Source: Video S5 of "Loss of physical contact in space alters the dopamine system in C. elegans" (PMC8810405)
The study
The authors grow C. elegans in liquid in spaceflight microgravity or in simulated microgravity (rotation in a 3D clinostat), and ask what this does to dopamine, movement and body length, and whether physical contact plays a part.

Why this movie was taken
It compares muscle calcium in swimming day 1 adults grown for 4 days from L1 larvae under three conditions, side by side: left, normal gravity (1G); middle, simulated microgravity; right, simulated microgravity with polyethylene beads (250-300 µm across) in the medium. Body wall muscle expresses the cytoplasmic calcium sensor GCaMP (Pmyo-3::GCaMP, goeIs3), brighter when calcium rises. Worms were filmed live in their culture bags with a stereomicroscope, at the same fluorescence settings. The paper says the signal is shown in the ImageJ "royal" colour table; blue is dim, and cyan, green and yellow are presumably brighter. Adults are about 1.3 mm long. Each panel has a small printed clock (00:01 in both the first and last frames, so the clip may loop); frame interval not stated, no scale bar visible.

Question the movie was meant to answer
Do muscle calcium signal and swimming movement differ between the three growth conditions, and does contact with a bead matter?

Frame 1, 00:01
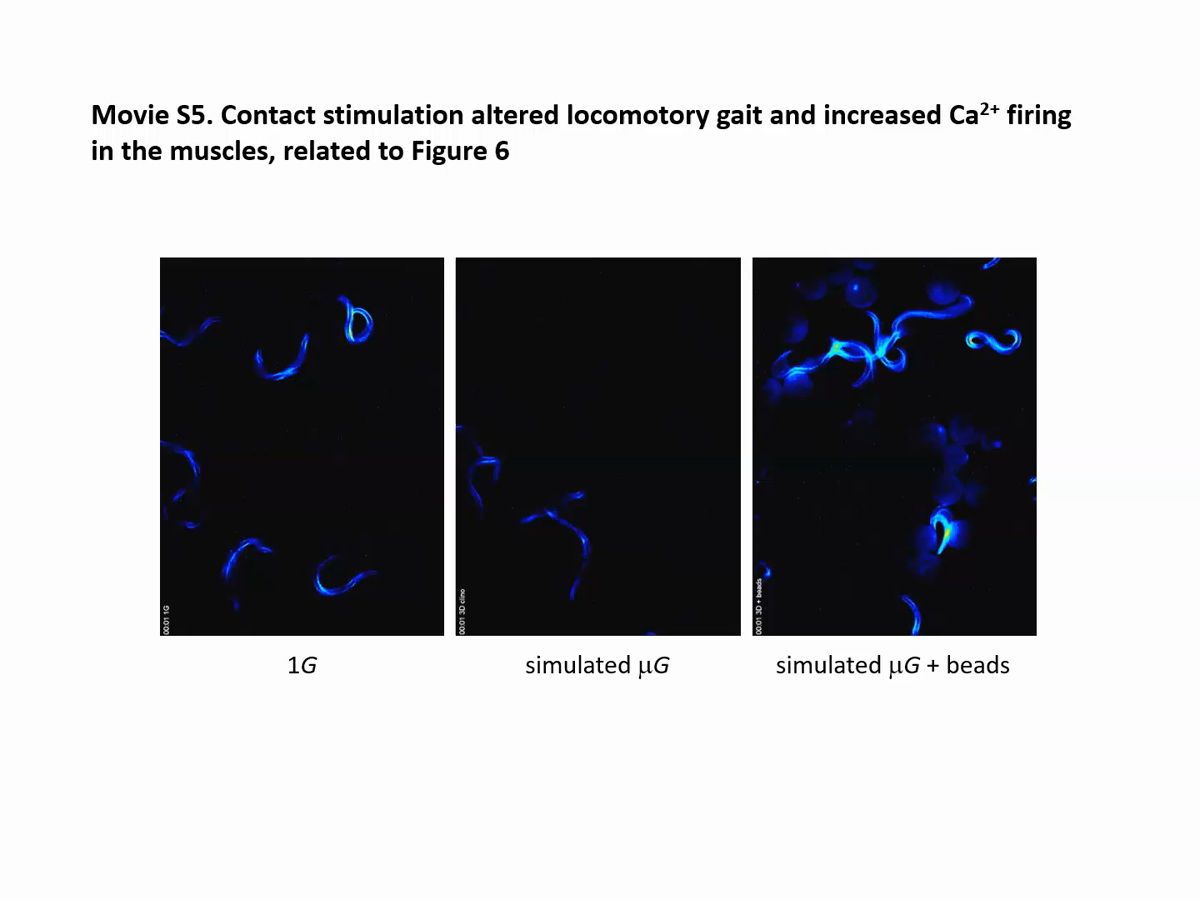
Body wall muscle drives these worms' swimming: its cells lie in two dorsal and two ventral strips, and cholinergic motor neurons excite one side while GABA neurons relax the other. Calcium entering an excited cell triggers contraction and brightens GCaMP, so each bend should carry signal on its shortened side. Known dopamine neurons (CEP, ADE, PDE) sense touch, and in other work dopamine promotes a crawling gait over swimming. The experiment therefore asks whether muscle activity falls when worms grow in rotating liquid, where they probably meet fewer surfaces, and whether beads restore it.

At this instant the 1G worms hold mostly C-shaped bends typical of swimming, one curled into a loop, with moderate signal along the muscle strips. The few worms from simulated microgravity also bend but look dimmer, suggesting lower muscle calcium. With beads, several worms are gathered among or beside them and signal is strongest, especially in a hairpin-bent worm against a bead cluster; a worm clear of the beads is also bright, in a tight S. Overlapping bodies and glow from the beads inflate some of this brightness, and GCaMP abundance could differ between worms. One frame cannot show gait or calcium firing.

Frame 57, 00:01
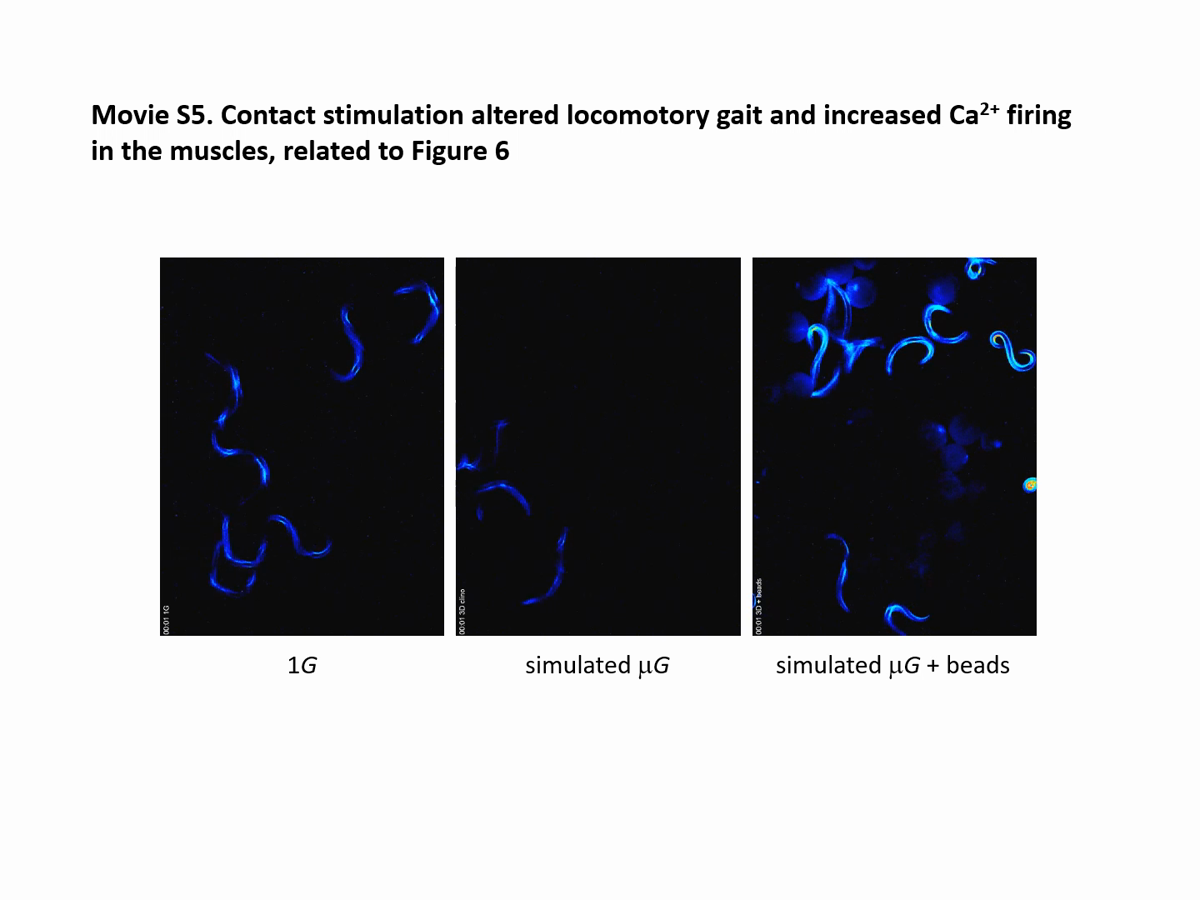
Motor circuits are cycling muscle contraction in all three groups: worms change posture and position, and bends form and relax. In 1G, several bodies now hold shallow S shapes with brighter patches at the bends, as expected if calcium rises in shortening muscle, so the C shapes noted earlier were only one phase of movement. Worms from simulated microgravity also keep bending but stay dimmest, so their weaker signal does not reflect paralysis.

With beads, what is probably the same hairpin-bent worm opens out, leaves its beads and dims markedly, all within about 0.13 s. This reporter line carries a GCaMP3 variant (PMC5560802), and GCaMP3 needs roughly 0.5-1.1 s to lose half its signal (PMC4630588, PMC4277086), so falling calcium cannot explain most of that drop. Unfolding removed overlap, and the fading bead glow shows that the beads had been returning the worm's light. The tight S-shaped worm, clear of the beads, stays bright as it passes through a loop, and a tight coil entering at the edge, with no bead beside it, becomes the hottest body in the group. High signal therefore does not require ongoing bead contact; lasting effects of growth with beads, perhaps through dopamine, are possible but untested here.

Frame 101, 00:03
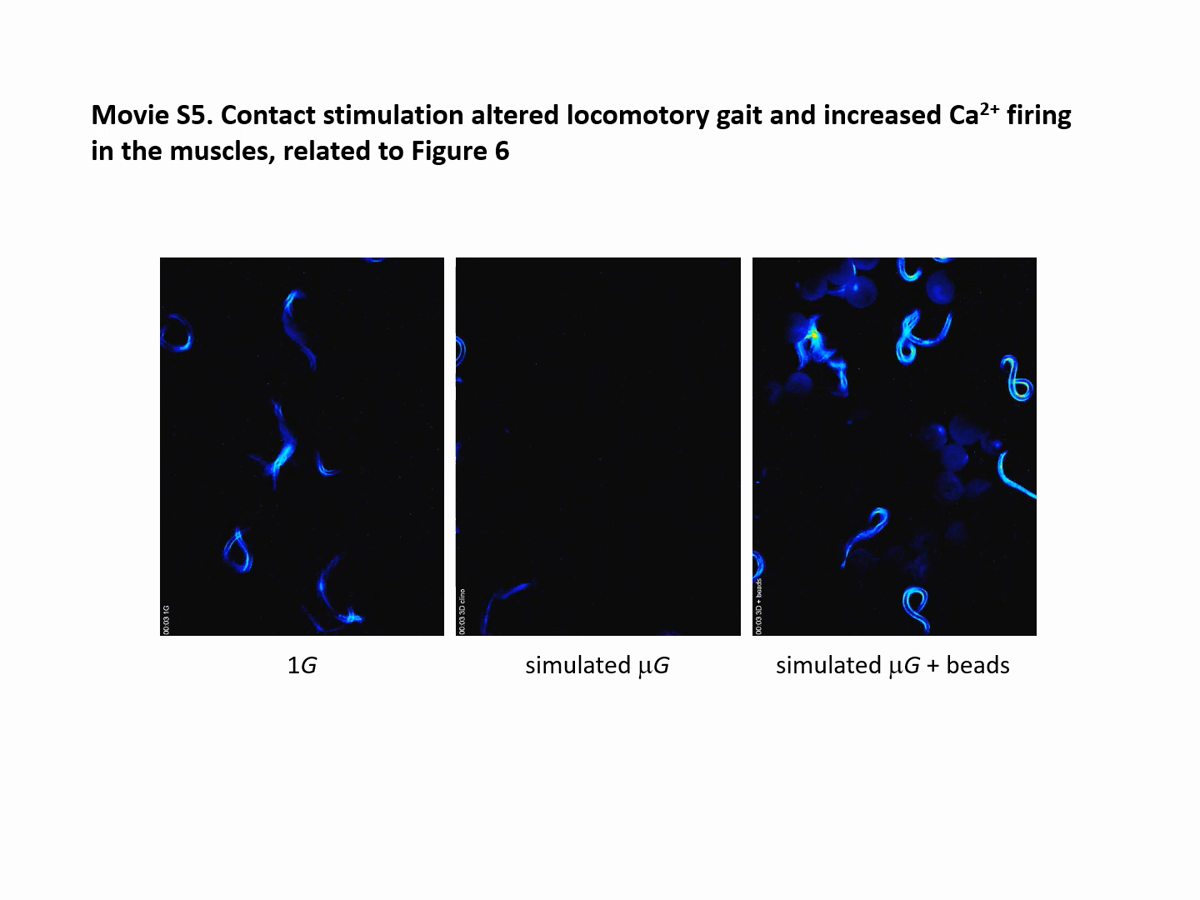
Motor circuits keep alternating contraction between the dorsal and ventral muscles, and with beads this produces deeper curling that reports calcium on the contracting side. One worm well clear of the beads cycles between a tight S and figure-of-eight loops while barely travelling, returning to almost the same S after about 1.2 s. In its open loops the muscle strip on the inside of the curve is hotter than the outer strip, and this holds where only a single layer of body is present, so stacking is not needed for it; compression of the shortened muscle could add a little. Its two opposed bends resemble crawling, but the coils exceed a normal crawl, so this is probably a mixed or altered gait.

A tightly coiled neighbour shows where overlap matters: as it unrolls, its intense core vanishes, so stacked tissue had produced much of the peak. Its extended single body nevertheless stays brighter than most 1G worms, consistent with higher muscle calcium, though more GCaMP could also explain it. The new hot spots beside the beads appear where worms cross, so they are not evidence of contact-triggered firing.

The 1G worms still pass through C, S and loop shapes with moderate signal. Those from simulated microgravity mostly swim out of view, so the emptier field is not falling calcium; the remaining worm is dim but still bending.

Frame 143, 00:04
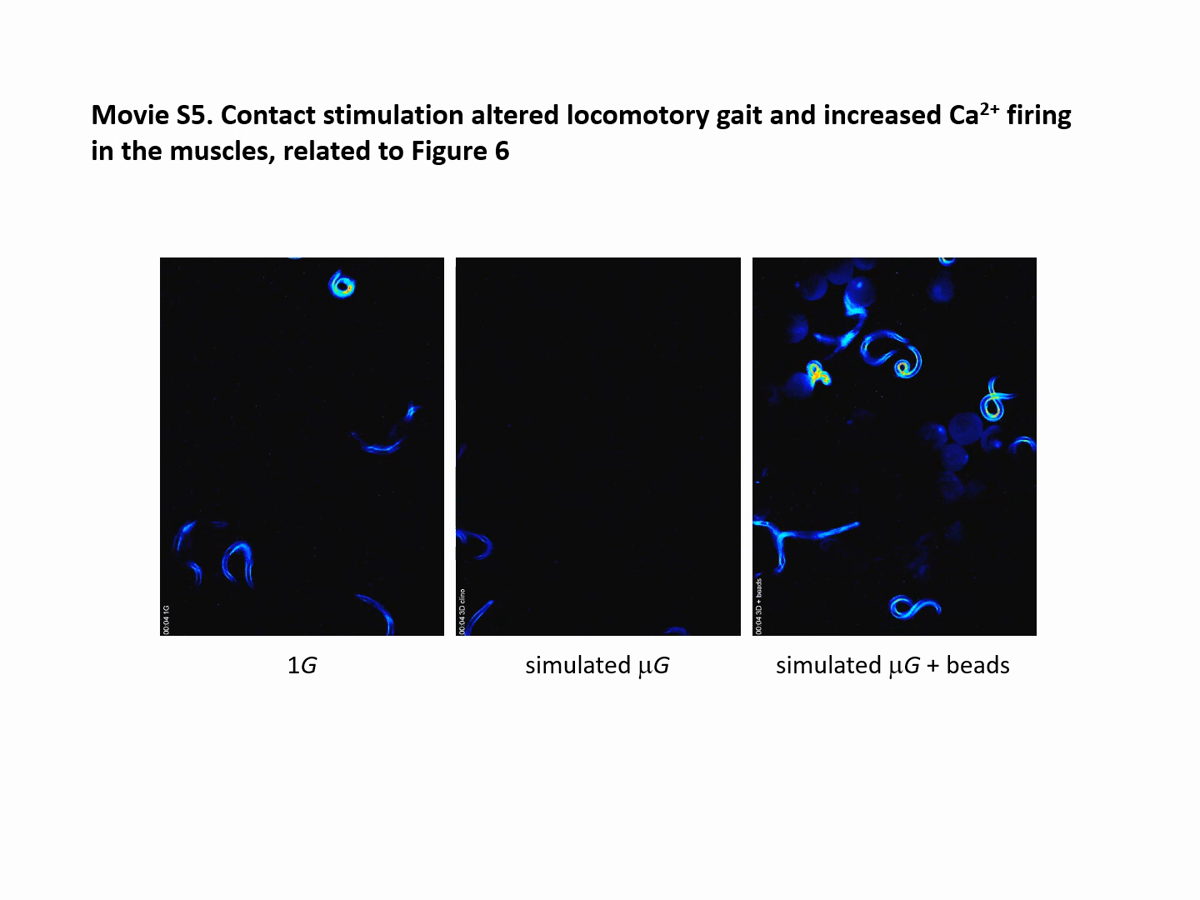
Motor circuits keep the worms cycling through bends in all three groups, but a few worms now hold extreme coils in which the contracting muscle folds over itself. A 1G worm enters as a tight ring and stays coiled, with a core that approaches, but does not quite reach, the bead group's hottest spots. Strong signal is therefore not unique to growth with beads, and coil depth, through both contraction and stacked tissue, is a major part of it.

With beads, a worm beside one bead stays knotted and intensely bright after its neighbour uncurls and separates, so the earlier explanation of worms crossing was incomplete. Self-overlap remains, and contact cannot be isolated as the cause. The two loopers away from the beads keep alternating S and figure-of-eight shapes almost in place, suggesting a sustained motor pattern, while another worm travels with shallow bends and dims, so gait varies within the group.

The few simulated-microgravity worms in view, at the field's edges, still bend and remain dim.

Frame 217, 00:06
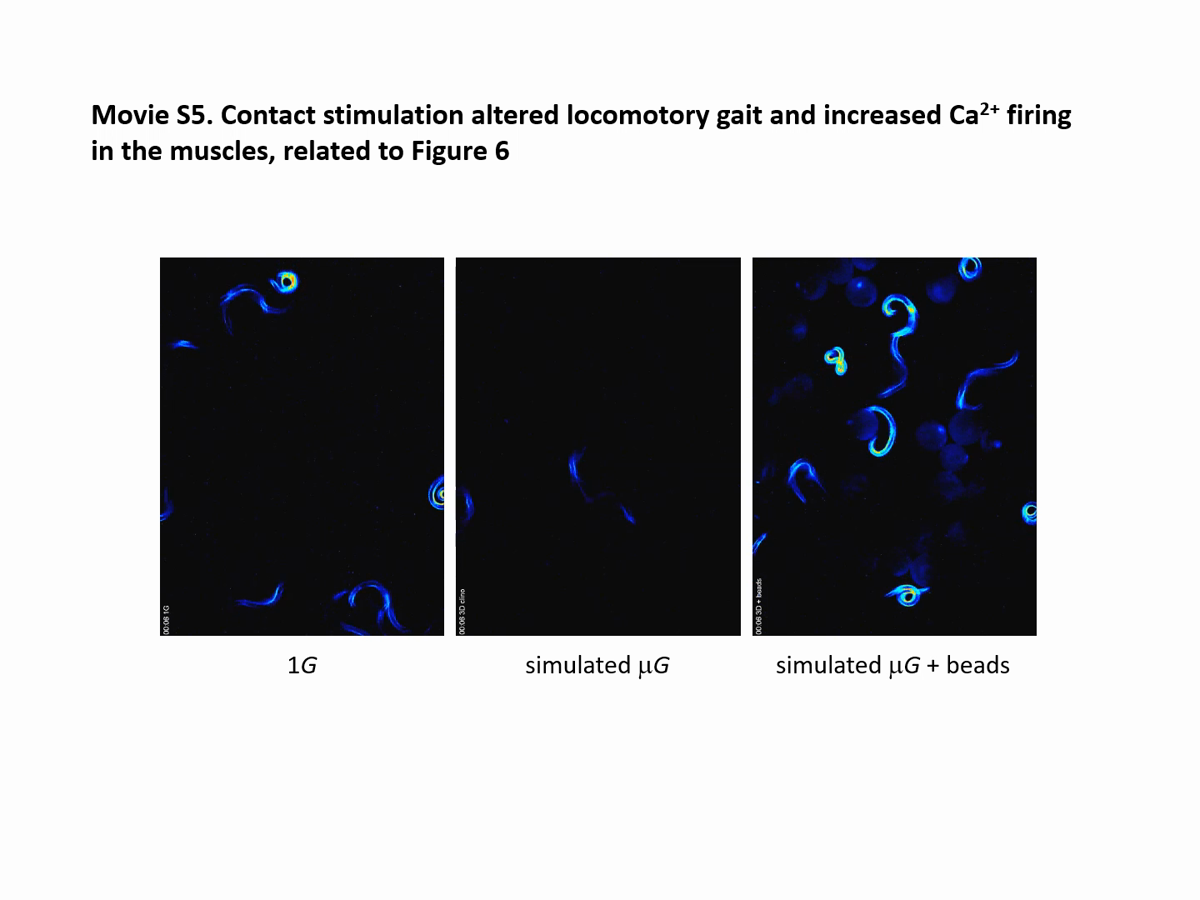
Motor circuits are switching worms between deep coiling and open undulation within seconds. The 1G ring noted earlier is gone partway through, then another worm curls from an open bend into a similarly bright coil while the extended 1G worms stay moderate, so coiling is a passing posture.

With beads, the small knotted worm moves clear of its bead, and the bead's glow fades, yet the worm stays bright as it folds into a hairpin and then a figure-of-eight. Its signal therefore outlasts contact, probably maintained by strong contraction plus overlap. One of the two loopers opens through S and C shapes into a shallow, dimmer body beside the bead cluster, so proximity to beads does not ensure high muscle calcium, and the motor pattern I called sustained is reversible. The other looper keeps coiling in place.

A simulated-microgravity worm now swims through the field in clear view with only faint muscle patches, flipping its bend from one side to the other almost every image, about 0.13 s by the clock. That is a far faster rhythm than the loopers' cycle of about a second, and faster than GCaMP3 can lose its signal, so the sensor blurs successive strokes together. Its dimness fits a lower average calcium level, lower GCaMP abundance, or brief calcium pulses that the sensor cannot follow.

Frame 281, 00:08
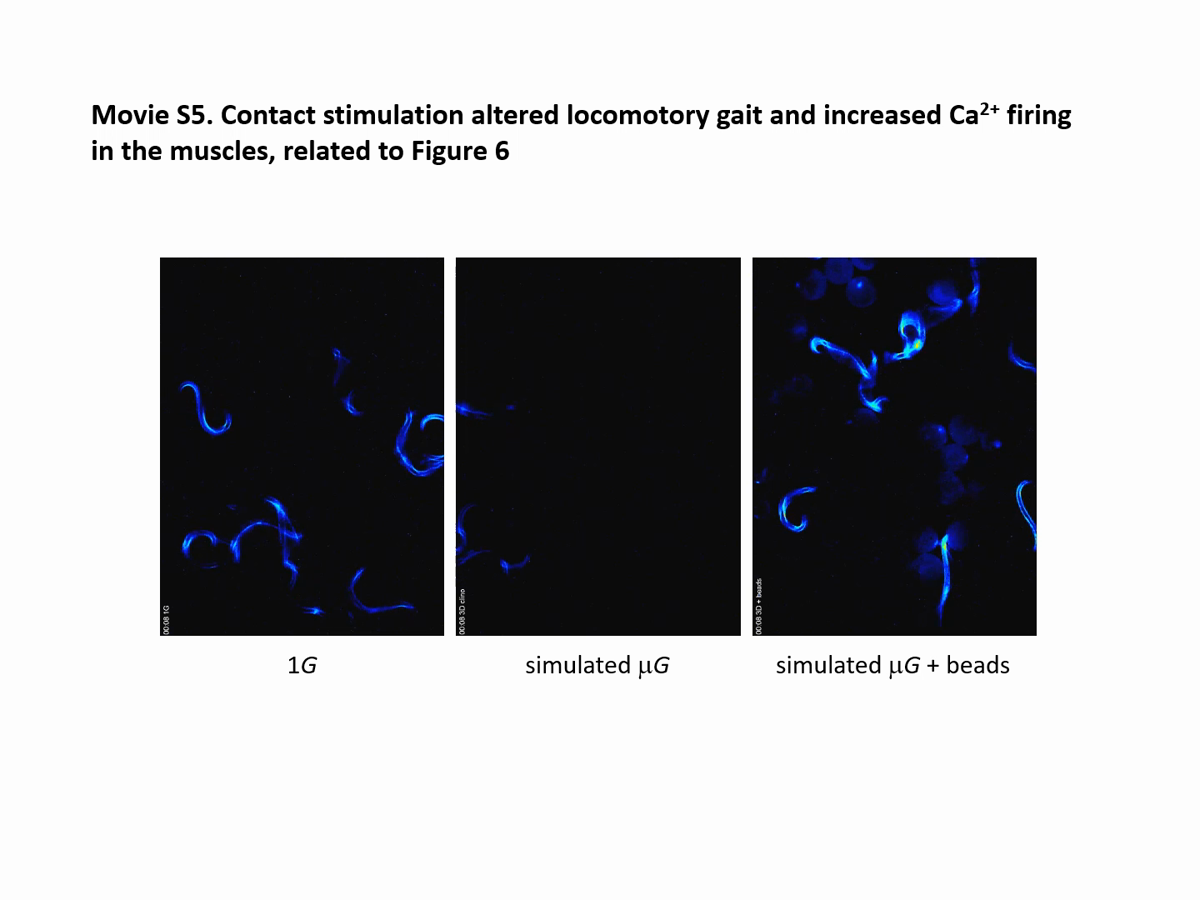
Motor circuits release the deep coils in both bright groups, and the muscle signal falls as the bodies open. The two tightly curled 1G worms unroll, others curl briefly near the bottom of the field, and by the end the visible 1G worms hold open C and S bends with moderate signal.

With beads, the small knotted worm unwinds through a bright S into a longer, dimmer body. The last looper, after more S and figure-of-eight shapes, straightens next to beads that now glow faintly. Its peak signal is lost despite this proximity, so coiling explains the brightest spots better than immediate contact does. A straight body has little one-sided shortening, so calcium probably falls, but lost overlap also contributes. Several extended bead-group worms remain somewhat brighter than 1G worms, leaving room for a lasting growth effect.

The simulated-microgravity worm swims toward the edge through repeated C and S bends without brightening, and another entering there is equally dim, so low signal accompanies active bending in more than one animal.

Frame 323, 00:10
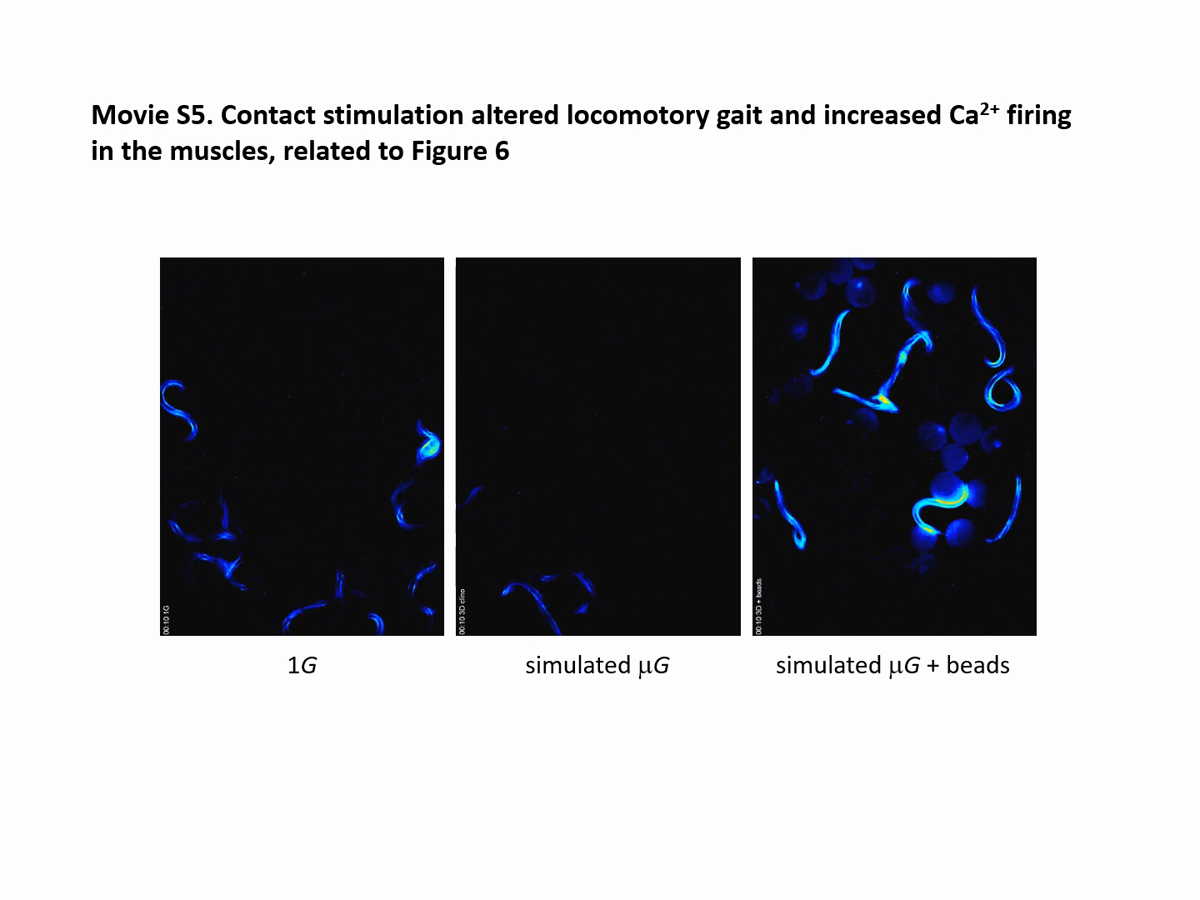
Motor circuits keep driving alternating bends in all groups, but one worm grown with beads now shows strong muscle signal without coiling. Starting nearly straight and dim against the lower beads, it hooks around them, opens into a broad C, passes through a shallow bend and settles into an S threaded between beads. Its muscle is brightest over the last three postures, where the body does not cross itself. I therefore leaned too heavily on coiling: higher calcium during bead contact is plausible, perhaps as the worm pushes against a solid surface or through touch-evoked dopamine. Bead-scattered light or a shift into focus could also contribute.

Elsewhere in this group, a worm winds into a tight bright ring and reopens, and another loops repeatedly at the edge with less signal. A 1G worm also reaches high signal when folded at the edge, while its open neighbours stay moderate. Several simulated-microgravity worms now bend through C and S shapes, still dim, extending that pattern to more animals.

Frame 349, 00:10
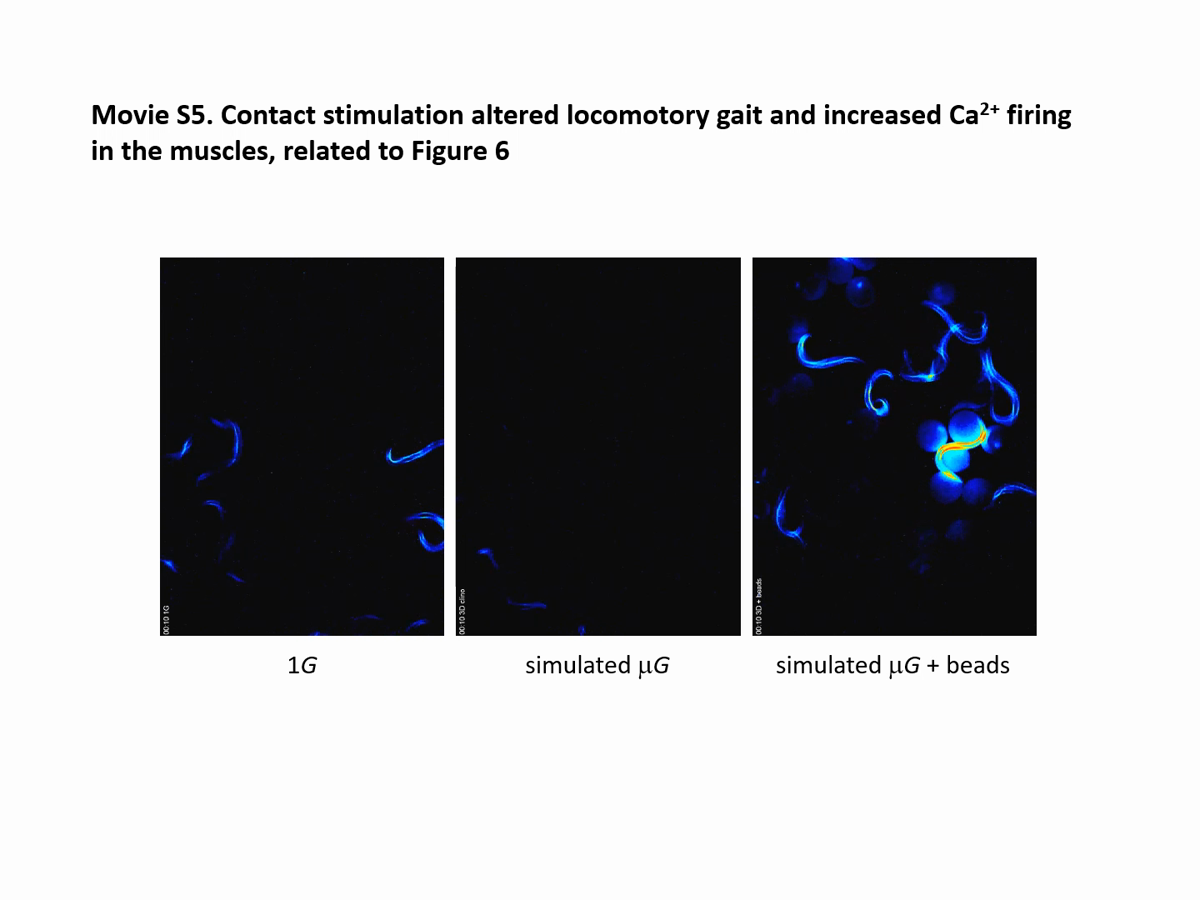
Motor circuits in the worm threaded between beads now drive a slow, crawl-like wave, while its muscle signal climbs to the highest in the movie. It keeps an open S, flattening and then deepening its bends as it works from the lower beads into the upper ones. Over the same interval, free neighbours pass through C shapes, rings and hooks, so the slower gait belongs to this worm among solid surfaces; in other work, added mechanical load also slows and shortens the wave (PMC4277086).

The rise comes without self-crossing, so contact or load may be raising muscle calcium. However, much of the body glows along both strips, even in nearly straight stretches, where a free looper is hot mainly on the inside of a bend. Either both sides are being excited together, perhaps to push through a tight space, or the beads flanking the worm are throwing its own light back over it; their faces toward the worm brighten in step. The size of the calcium rise therefore remains uncertain.

Away from the beads, two worms coil tightly and then reopen, losing their bright cores, and the folded 1G worm dims as it uncurls, so coiling still explains those peaks. The simulated-microgravity worms keep bending, faintly, near the edge.

